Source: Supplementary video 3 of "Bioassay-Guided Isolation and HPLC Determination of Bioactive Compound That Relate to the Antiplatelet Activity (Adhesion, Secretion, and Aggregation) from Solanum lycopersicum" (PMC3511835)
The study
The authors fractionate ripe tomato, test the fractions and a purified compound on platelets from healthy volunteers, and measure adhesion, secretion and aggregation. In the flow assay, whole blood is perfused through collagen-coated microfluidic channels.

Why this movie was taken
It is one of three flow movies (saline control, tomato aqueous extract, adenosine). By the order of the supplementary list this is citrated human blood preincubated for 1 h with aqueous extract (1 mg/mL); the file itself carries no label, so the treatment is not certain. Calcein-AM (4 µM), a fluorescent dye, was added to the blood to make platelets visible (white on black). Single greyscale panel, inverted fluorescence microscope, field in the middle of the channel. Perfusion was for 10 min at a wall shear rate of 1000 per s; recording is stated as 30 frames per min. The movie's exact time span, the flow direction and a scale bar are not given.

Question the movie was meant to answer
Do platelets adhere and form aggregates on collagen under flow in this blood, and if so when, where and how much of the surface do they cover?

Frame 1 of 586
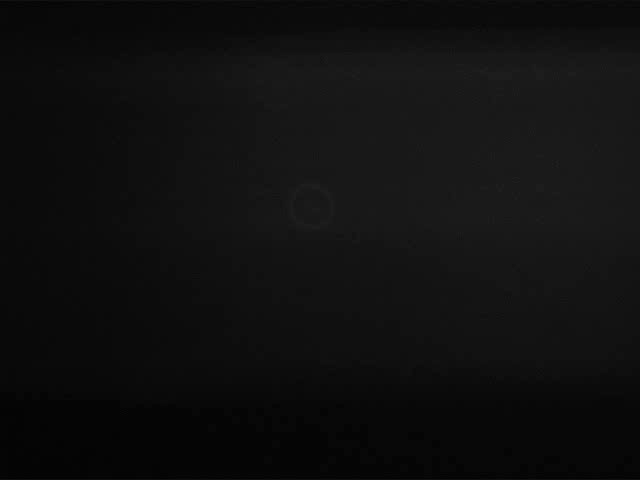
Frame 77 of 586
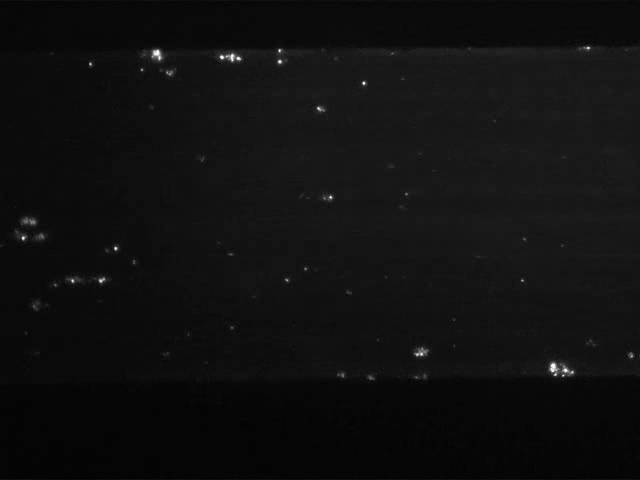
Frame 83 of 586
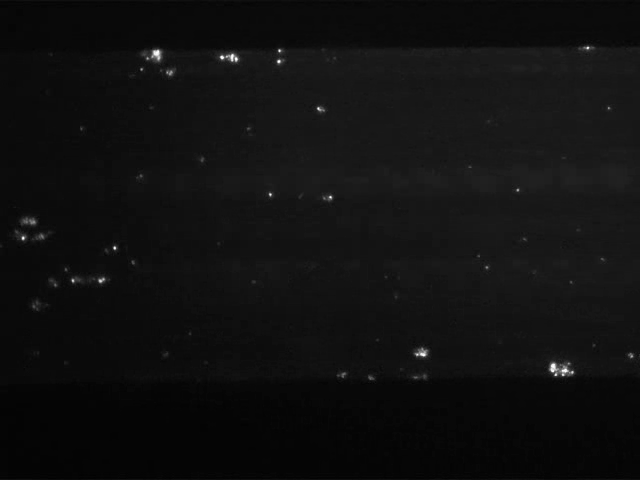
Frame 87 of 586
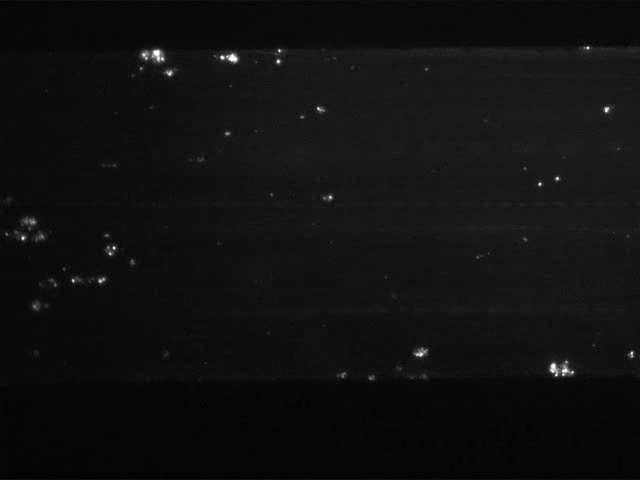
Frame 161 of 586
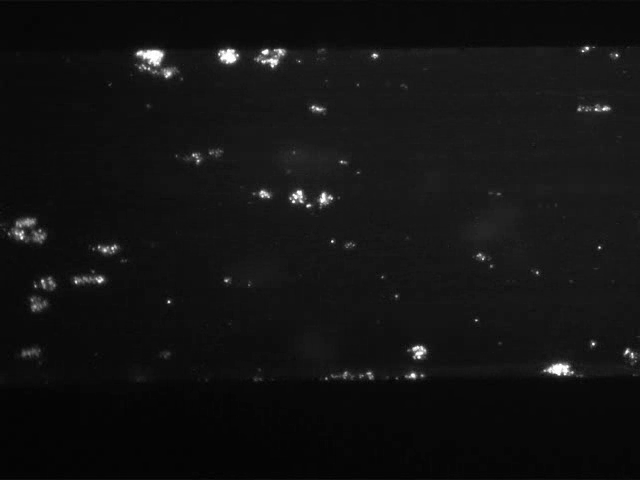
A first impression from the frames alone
A site that loses its first platelets is occupied again and becomes a major mid-channel aggregate. Seen: at frame 17 about five bright spots sit mid-channel, and most are gone by 34. The trio that dominates mid-channel from about 117–161 grows on nearly the same short stretch. Its member nearest the lobed-cluster end has a spot at almost the same place at 34 and 50, none clear at 67 and 77, and one again at 83, 87, 100 and 117. The middle position is also filled intermittently (17, about 67–83, then 117). The notes describe the early loss and the later trio separately and do not link them. Inference: the site keeps its adhesiveness after losing platelets. Possible causes are a collagen or VWF-rich patch, residue left by detached platelets (membrane, VWF or fibrinogen), or agonist and flow effects of the one spot that stays. If residue is the cause, a failed attachment could prime the later one. Sampling is sparse, so a small registration error or chance is possible.

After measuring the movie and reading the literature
Platelets keep landing on the same small spots
In one movie of blood labelled as tomato-extract treated, 66 of 295 emptied platelet positions were later filled again, about 3.6 times as often as unused positions in the same row; fixed sticky patches explain this most simply, but a lasting trace of the lost platelet cannot be ruled out.

The first reader saw early mid-channel platelets disappear and a trio of aggregates grow on the same stretch, and asked whether the site stays adhesive and whether a failed attachment primes the next.

What is untested comes first. Collagen and VWF were not imaged, vacated positions were not stained, and the pattern did not repeat in the adenosine movie (4/290 refilled against 3.4% at control points). The saline movie is too crowded to decide.

At the site, the observation is part right. A clump was already there, out of focus, in frames 1-9 and resolves into about six spots at 17. The middle position is emptied by frame 29, receives several dim brief visitors, and is held from 117. The left position had no frame-17 spot; its later sightings, from 83, are one residence. The right position has been occupied in every image since frame 24. One of three positions was therefore truly lost and regained.

Across the field the idea holds better. Of 295 isolated positions that emptied, 66 (22%) were later stably refilled, against 6.2% of never-occupied points in the same row. Interior arrivals within 3 px of one another number 136 against 21 expected. The reader's stated refutation therefore fails in this movie, although 229 of 295 were not refilled.

Does the lost platelet prime its spot? A fast-fading trace should make returns come soon. They do not: 43 of 136 pairs fall at lags of 3-9 images against 42.9 expected, and stricter detection gives fewer than expected. Simulation limits this claim. The test would catch a trace fading over about five images if it caused a tenth of arrivals, but would usually miss one lasting ten images or more, roughly 50 s. Refilling hazard falls late (0.029 to 0.019 per image), which mixed patches and fading residue both predict.

I first leaned on the surviving right-hand spot as an upstream anchor. The test does not support that: new spots lie left of persistent ones 117 times and right 93 times (P=0.11), with refilling 14/36 against 4/17. Flow direction is also only inferred, and the adenosine movie shows no leftward bias.

The simplest reading, at about 70%, is fixed sticky patches in a dried fibrillar coating. Uneven fibre size and density is a recognised problem of such coatings (PMC3552855). Tethers left by platelets were not seen to form on collagen (PMC13385270). The paper reports only coverage and fluorescence. What is new is a count from a single channel, with an ordinary likely cause.

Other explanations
1. Residue left by the lost platelet primes its spot (about 12%). For: the profile peaks within about 4 px; hazard falls late. Against: no excess of quick returns (43 of 136 against 42.9). Fluorescence at vacated points returns to background, though a residue without dye would be invisible. A trace lasting a minute or more is not excluded. Other movies: adenosine has an early excess in one strict setting (5 of 9 against 2.1, P=0.034) that is absent in two others (14 of 38 against 12.1; 0 of 2); saline has 7 of 7 pairs at lags 5-9 against 3.9 (P=0.016) but 7 against 6.3 when lags 3-9 are used. Too few to count either way.
2. Effect of the attached anchor (about 8% as the main cause; may contribute at the site). Flow direction is itself inferred: isolated spots step left more than right here (142 against 48) and in saline (180 against 66), but not in adenosine (126 against 144). New spots left against right of a persistent spot: 117 against 93 (P=0.11). Refilled: left 14/36, right 4/17 (not significant). Refilling also persists with no platelet within 15 px.
3. Artefact, flicker or the same platelet sliding away and back (about 7%). The early focus step and repeated frames are real. The excess survives 4-8 empty images and a high threshold; sliding is seen in the kymograph and may add some events.
4. Chance at this single site (about 3% for the field pattern; for the site alone P=0.04-0.06 and chosen afterwards).

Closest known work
Nearest: PMC3552855 (opened at matching passages): cites heterogeneity in fibre size and density as a drawback of fibrillar collagen in flow assays. Same proposed cause; it does not, in the passages read, measure refilling of vacated positions.
PMC7037340 (opened, passages): sparse collagen gives few large dispersed thrombi, dense collagen many small ones; no event tracking in the passages read.
PMC12960359 (opened, passages): scattered clots on collagen modelled with stochastic attachment and detachment; no refilling test in the passages read.
PMC13385270 (opened, passages): platelets leave integrin-rich tethers on VWF or other anchors under flow, but the authors saw none formed on collagen. Bears against one form of residue.
PMC13365112 (opened, passages): added platelet microparticles raise the number of adhesion sites on collagen at lower shear while reducing thrombus area; not residue of a lost platelet.
Left as new: only the count of refilled vacated positions in one movie.

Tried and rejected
Distance-matched test: large excess but mixes patch, memory and flicker; replaced by gap, isolation and same-row controls. Edge bias: interior-only repeat keeps the excess. Unconditional space-time test: biased toward later lags because the shortest are empty by construction; redone conditionally. Downstream-anchor explanation, favoured in my first draft: dropped after the left/right test was not significant. First adenosine segmentation was too coarse (52 images); redone with 125. Ten literature searches returned no paper on refilling of vacated platelet positions.

